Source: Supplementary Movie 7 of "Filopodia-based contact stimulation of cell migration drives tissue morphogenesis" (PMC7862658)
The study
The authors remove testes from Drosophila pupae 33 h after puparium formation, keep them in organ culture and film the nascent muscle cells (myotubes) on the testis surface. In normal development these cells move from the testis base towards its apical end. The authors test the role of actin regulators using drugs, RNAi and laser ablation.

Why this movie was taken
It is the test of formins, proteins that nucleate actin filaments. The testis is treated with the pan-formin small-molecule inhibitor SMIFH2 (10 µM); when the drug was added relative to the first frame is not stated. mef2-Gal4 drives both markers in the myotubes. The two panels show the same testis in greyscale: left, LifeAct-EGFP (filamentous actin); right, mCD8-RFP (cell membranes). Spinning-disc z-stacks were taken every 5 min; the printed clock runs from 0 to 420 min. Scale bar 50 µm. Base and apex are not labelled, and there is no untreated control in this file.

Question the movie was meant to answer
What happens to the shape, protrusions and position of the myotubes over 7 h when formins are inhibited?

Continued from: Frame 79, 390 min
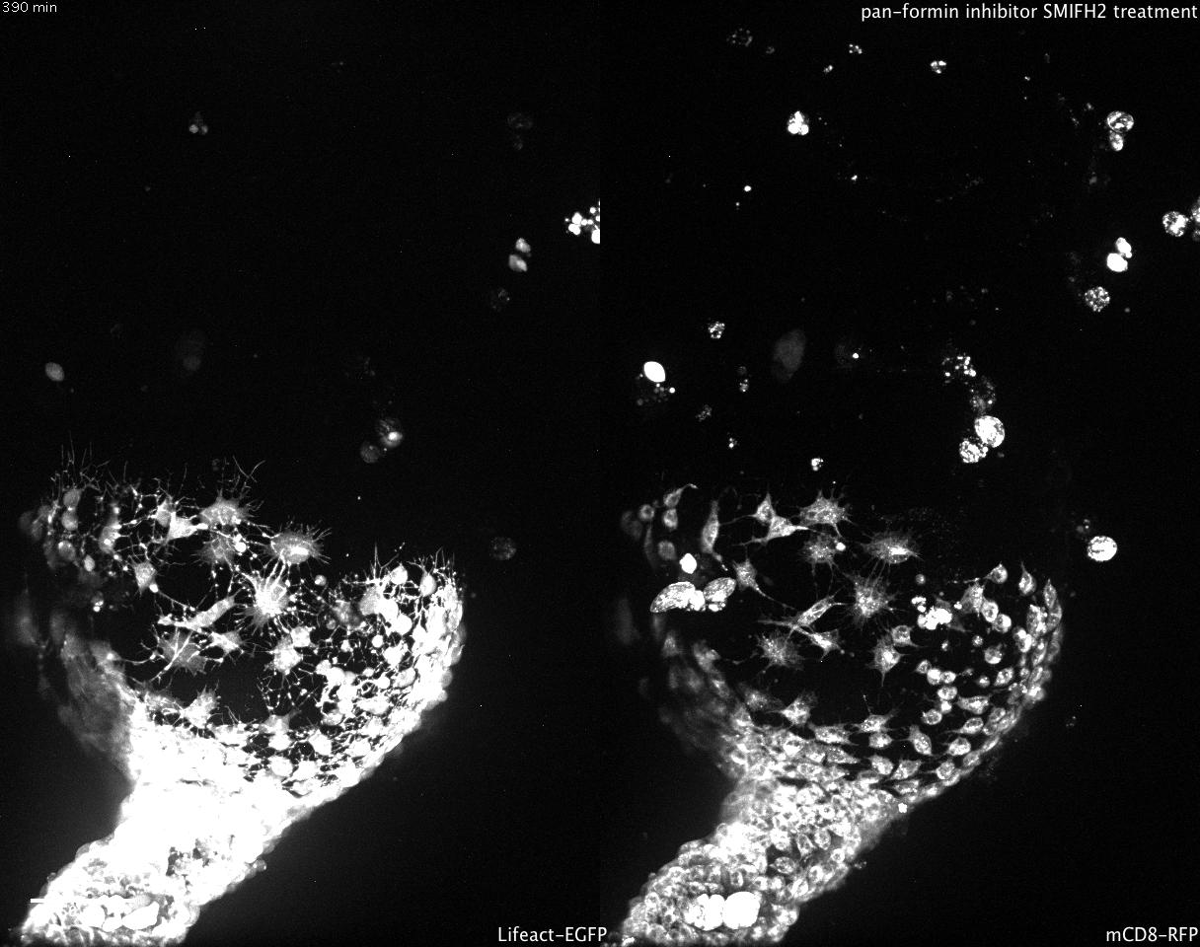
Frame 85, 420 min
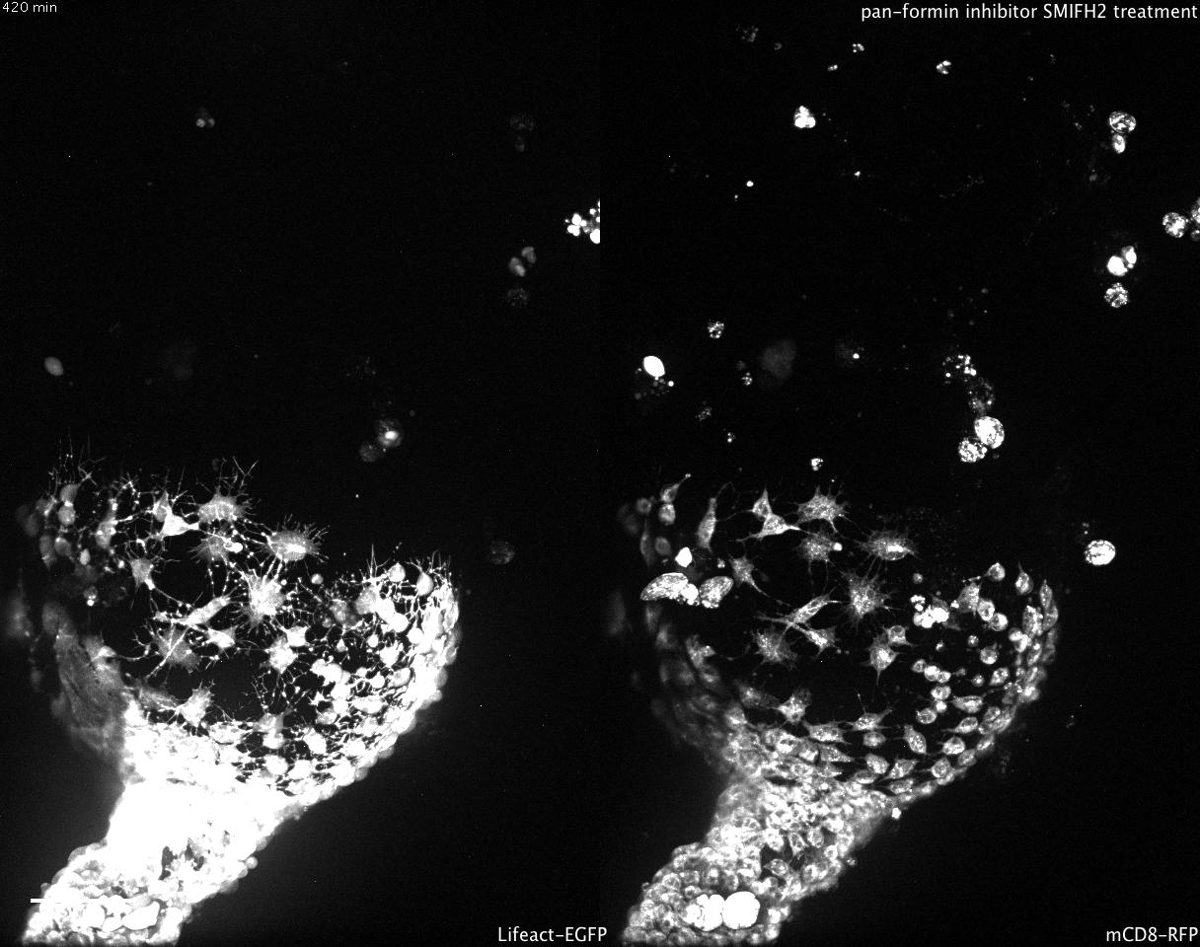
The myotubes end the 7 h as separate, anchored cells that still extend protrusions but do not migrate. Over the last 30 minutes the front gains no clear ground, and the stellate cells keep their spacing to within about 2 µm. Their LifeAct-positive spikes and the long, straight processes between the central cells persist, so actin-rich protrusions have outlasted the broad contacts. The stub left by the bay link has drawn back further toward the flank.

On the narrow stalk, rounded cells still lie closely packed apart from a few local spaces. The outer shoulder opposite the steep flank remains blurred, with a continuous LifeAct layer, so the separated field covers the front, the middle and the steep flank but not demonstrably the whole base.

Under SMIFH2, then, most of the myotube sheet became a field of compact or star-shaped cells with little directional bias. Probably formin-dependent actin helps maintain contacts or convert protrusion into body movement, while Arp2/3 or residual formin activity sustains the processes. Cadherin-N is known to join these myotubes in the finished muscle sheath (PMC5769643), so a failure to anchor or support cadherin contacts is one possible route. Off-target myosin inhibition and culture decline remain possible, and this movie lacks the control needed to separate them.

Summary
Nascent testis myotubes normally migrate as a connected sheet: actin-rich protrusions explore the substrate, while contacts with neighbours hold the group together and probably bias its movement. Here, under SMIFH2, the sheet remodelled and then came apart without advancing. At 0 min the myotubes formed a joined network around large gaps. Over the first 85 min the margin on the steep flank withdrew toward the base by about 20 µm relative to nearby debris, fastest in the first 10 min, while the middle of the front roughly held. Small basal gaps closed, and cells near the front were pulled into concave, star-like shapes. Between about 45 and 180 min the base pinched into a stalk and its notch rose by nearly 50 µm, so the covered region shortened; muscle contraction or tilting of the explant could explain this. From 60 to 135 min broad contacts gave way to thin processes, and frontal cells became stellate with radial LifeAct-positive spikes. Separation reached the crowded steep flank by 180-235 min. At 420 min most cells on the front, middle and steep flank were isolated but still anchored, while cells on the narrow stalk, probably the seminal vesicle, remained mostly packed. Probably formin-dependent actin helps keep margins broad and joined; Arp2/3 or residual formin activity may sustain the remaining processes.

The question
The myotubes changed from spread, connected cells into compact, spindle-shaped or stellate ones, kept filopodia-like protrusions, and gained no ground over 7 h, with an early loss on one flank. Frames at 0, 85, 235 and 420 min show this best; nearby debris helps separate organ drift from migration, though debris pieces disagree by several µm. The movie answers the descriptive question clearly for this testis, but only partly shows what formins do. It has no untreated control of its own. In the study's movie of testes without inhibitor, the front climbs roughly 100 µm in under 5 h as a joined sheet, and in its movies of Arp2/3 inhibition (CK666, arp3 RNAi) the cells also stay connected over 7 h, though with large holes under CK666. Scattering into stellate cells is therefore not simply what culture or any actin perturbation does. The time of drug addition is unknown, and at 10 µM SMIFH2 may also act on myosins: formins are half-inhibited at about 5-15 µM, but Drosophila myosin 5 at about 2 µM in vitro (PMC8121067). Myosin II is itself needed for these myotubes to migrate (PMC5769643). Persistent spikes do not prove that filopodia are formin-independent, because inhibition may be incomplete and spike number and turnover were not measured.

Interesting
First, separation spread from stretched frontal cells to the crowded flank, and hardly reached the stalk. Crowding may delay contact loss, though drug access, cell maturity or a different substrate on the stalk could differ. I am fairly sure of the order as far as the flank, but not of the base, where one shoulder drifts out of focus and the signals are saturated. Drug washout, cadherin imaging and local ablation to lower density would test it.

Second, the separated cells took two forms: radially spiky stellate cells near the front, and smoother, compact cells on the flank. Substrate adhesion or available space may set the form. I am moderately sure, since flank curvature affects the view. Integrin imaging and mosaic formin RNAi could test this.

Third, thin links outlasted broad contacts by hours. The beaded one across the bay lasted until about 345-390 min, when it parted near its rounded anchor, and the cells on either side barely moved. It was probably a retraction fibre or tether bearing little load by then. I am confident of the break but unsure of the link's nature. Cutting younger links with a laser and measuring recoil, with cadherin imaging, would distinguish these.

